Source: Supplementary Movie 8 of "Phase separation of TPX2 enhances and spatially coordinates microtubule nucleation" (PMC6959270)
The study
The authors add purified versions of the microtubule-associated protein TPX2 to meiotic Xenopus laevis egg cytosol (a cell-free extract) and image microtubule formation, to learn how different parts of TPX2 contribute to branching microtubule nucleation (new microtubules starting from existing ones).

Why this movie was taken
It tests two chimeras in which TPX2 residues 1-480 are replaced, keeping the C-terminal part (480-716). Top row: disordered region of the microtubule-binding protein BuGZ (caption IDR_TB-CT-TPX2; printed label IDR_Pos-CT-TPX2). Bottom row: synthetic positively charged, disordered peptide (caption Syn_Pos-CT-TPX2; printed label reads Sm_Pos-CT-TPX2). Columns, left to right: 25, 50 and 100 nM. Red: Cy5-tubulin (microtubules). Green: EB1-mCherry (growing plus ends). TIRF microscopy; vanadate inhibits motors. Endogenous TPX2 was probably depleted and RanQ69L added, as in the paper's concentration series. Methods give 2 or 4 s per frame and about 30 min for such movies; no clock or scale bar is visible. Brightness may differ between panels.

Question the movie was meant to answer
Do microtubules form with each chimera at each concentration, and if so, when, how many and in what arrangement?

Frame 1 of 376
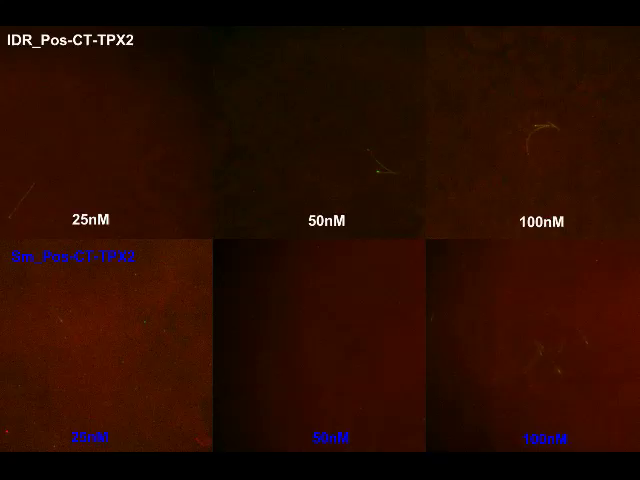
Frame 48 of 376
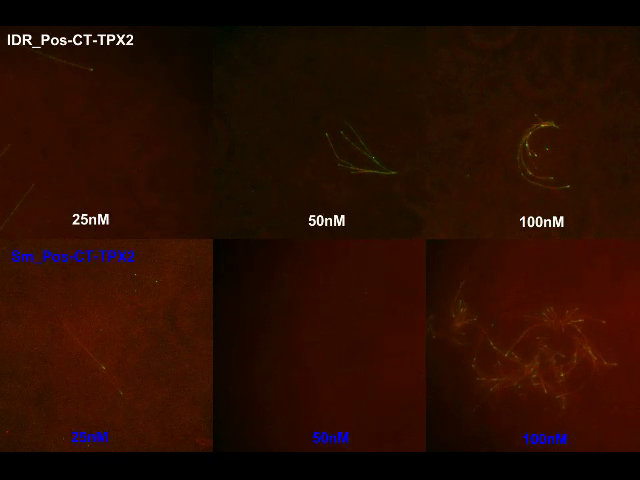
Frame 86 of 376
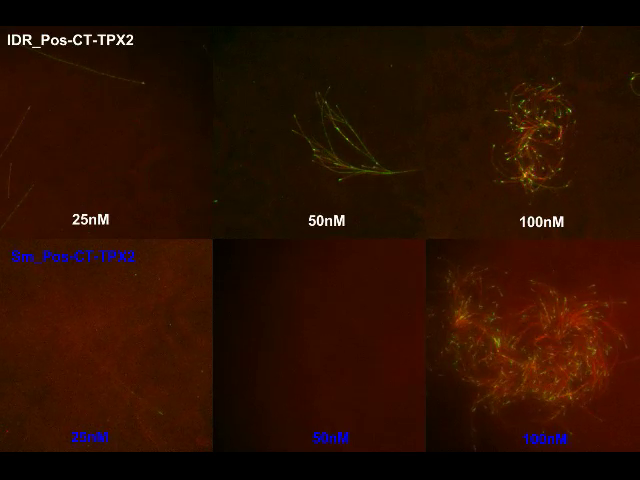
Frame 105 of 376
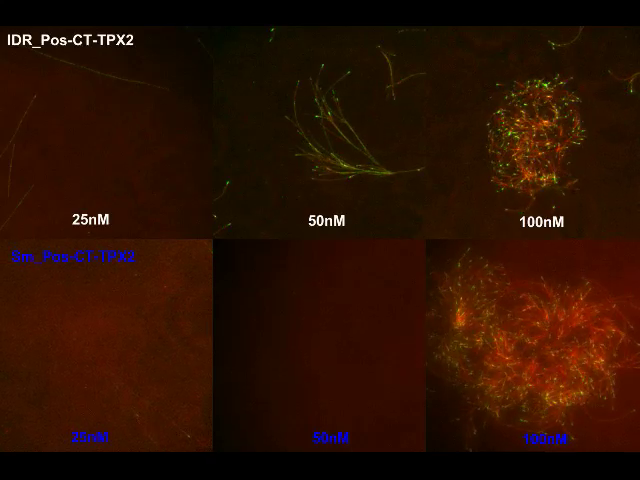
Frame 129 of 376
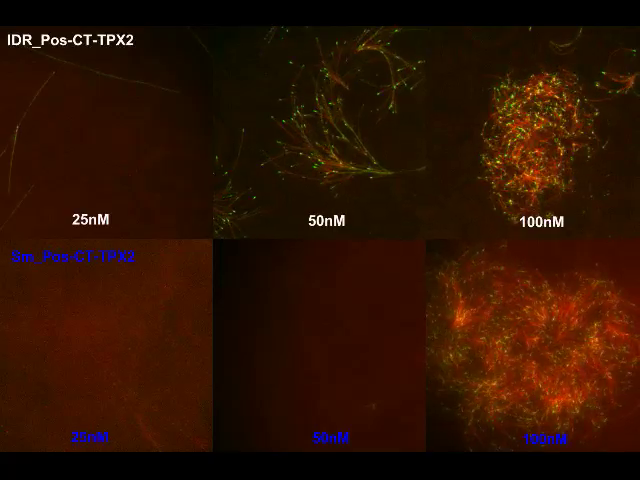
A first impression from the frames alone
Microtubules curve more at higher BuGZ-chimera dose, and the curvature is present before the network becomes crowded. Seen: at 100 nM the founder is already bent at frame 1 and forms an almost C-shaped arc by frames 33-54, when only a few microtubules exist. At 50 nM the arms of the main fan bend gently in one shared sense (frames 43-118) and a second network grows as an arch. At 25 nM the filaments are long and nearly straight. The synthetic chimera's 50 nM rays are mostly straight. Inference: tubulin depletion and crowding by daughters cannot start this curvature, because it precedes branching. The disordered BuGZ segment may coat or laterally link the lattice, and daughters laid along a bent mother would then copy its shape. Chance bending by flow or surface attachment is the main alternative, since each dose is one field.

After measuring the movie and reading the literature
Microtubules curve at high TPX2 C-terminal dose
In the published fields of frog-egg cytosol, microtubules are usually nearly straight or gently bent at low doses of proteins carrying TPX2's C-terminal half and often strongly arced at the highest dose, including with that half alone, so the BuGZ segment is not required; the cause is untested.

No test of cause was possible: there is one field per dose, no image of the protein on these filaments, and no buffer or glass-coating control. What follows is an association with dose.

The bending is real. At 25 nM BuGZ chimera, 4 of 4 traced filaments are nearly straight (radii 150-716 px); at 50 nM 2 of 2 arms bend gently (53, 88 px); at 100 nM the founder is an arc of radius 31-33 px turning 187 degrees by frame 43. The part laid down by frame 22 has not moved by frame 43 (median 0.45 px), so the tip grows along a curve rather than the filament being dragged. Three slow comet tracks at 25 nM disagree and were set aside as probable tracking errors.

The BuGZ explanation fails. The synthetic chimera matches BuGZ at 50 nM and curves early at 100 nM. TPX2's C-terminal half alone is nearly straight at 250 and 500 nM and forms arcs and rings at 1000 nM; FUS and TOG fusions curve at 1000 nM. In all, 6 of 6 constructs with residues 480-716 are more curved at the top dose than at a lower one, and the one lacking them shows no rise up to 2500 nM. Strongly curved tracks number 46 of 79 at top dose, 17 of 165 at lower doses and 4 of 41 for the N-terminal half. Against this, 33 of 79 top-dose tracks are not strongly curved, FUS 250 exceeds 500 nM, full length is flat from 250 to 500 nM, and 2 of 4 tracks at 10 nM full length are curved.

The reader's exclusion of crowding holds for two lone filaments in other movies. Branching alone does not suffice: full-length 100 nM nucleates near its maximum with 0 of 12 tracks strongly curved. Flow is unlikely, since 23 of 46 curved tracks turn each way. Gliding is unlikely because lattices are static, though the printed vanadate dose is low. Surface attachment that grows with dose remains a serious rival.

The paper's searched text, Figs. 3-5, Supp. Fig. 6, supplement text and reviews do not mention filament shape; Supp. Figs. 5 and 7 were not viewed. The nearest opened paper places this fragment between protofilaments, which makes a lattice effect plausible but does not report curvature. One relevant study could not be opened. The decisive test is the C-terminal half titrated onto dynamic microtubules in buffer on differently coated glass.

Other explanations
1. Dose-dependent sticking to the glass with the tip pinned as it grows (about 30%). FOR: static arcs in the TIRF plane; charged constructs. AGAINST: random pinning should wander, whereas the two traced founders keep one sense over 171-187 degrees with residual below 1 px. Not separable from rival-free lattice effects without a buffer or coating test.
2. Residual motor gliding or pushing (about 7%). FOR: Methods print orthovanadate at 0.5 uM, low unless a misprint; the C-terminal half has an Eg5-binding domain. AGAINST: both traced founders are static (medians 0.45 px over 21 frames and 0.33 px over 29), although the CT 1000 trace has a local maximum shift of 3.1 px.
3. Chance among single author-chosen fields (about 10%). AGAINST: 6 of 6 series rise.
4. Loading flow (below 3%). AGAINST: 23 of 46 strongly curved top-dose tracks turn each way.
5. BuGZ segment as the necessary cause (below 3%). AGAINST: CT alone and the FUS, TOG and synthetic fusions curve. It may still lower the dose needed; two constructs, one field each.
6. Crowding, daughters or tubulin depletion as initiator: excluded for the 2 lone filaments only. Branching alone is not sufficient: full-length 100 nM has 0 of 12 tracks above 0.03 with near-maximal nucleation (Fig. 3c), and CT 500 nM about 2 of 36. But all five top-dose curved fields do go on to branch.
7. A fixed-handed lattice twist: not favoured, handedness is 23:23.

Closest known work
Nearest opened: PMC10284871 (keyword passages). Same C-terminal fragment (about 480-715) bound between adjacent protofilaments and stabilising microtubules; no passage on curved microtubules found. What is left as new: the shape of growing microtubules as a function of dose, and its presence with the C-terminal half alone.
PMC6959992 (opened by keyword): reconstituted branching; no match for curved, curvature, bent, bend, bundl.
PMC8390506 (opened by keyword): TPX2 and importins; no match for curved, curvature, bent, bend, straight.
Abstract openings only: PMC6519983 (branch position, not filament shape), PMC4379470 (bundles bend under flow without motors or MAPs, same kind of shape, different cause), PMC8798045 and PMC9948759 (SSNA1 and CSPP1 on growing ends and lattices).
PMC5379942, recalled from memory as a TPX2 domain study in the same extract, could not be opened, so an earlier mention of bent microtubules is not excluded.

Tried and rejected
First tracking run returned nothing, probably a time-out; rerun with limited frames. The 3 slow BuGZ 25 nM comet tracks (median 0.037/px, against the reading) were set aside for lattice traces. The tests in a check drop tracks slower than 0.35 px/frame, a threshold chosen after a check. Turn angles of one 25 nM trace (84 degrees) and the upper 50 nM trace are inflated by path kinks; radii are used instead. Consistent handedness was sought and not found. Growth speeds were not compared because frame interval may be 2 or 4 s.

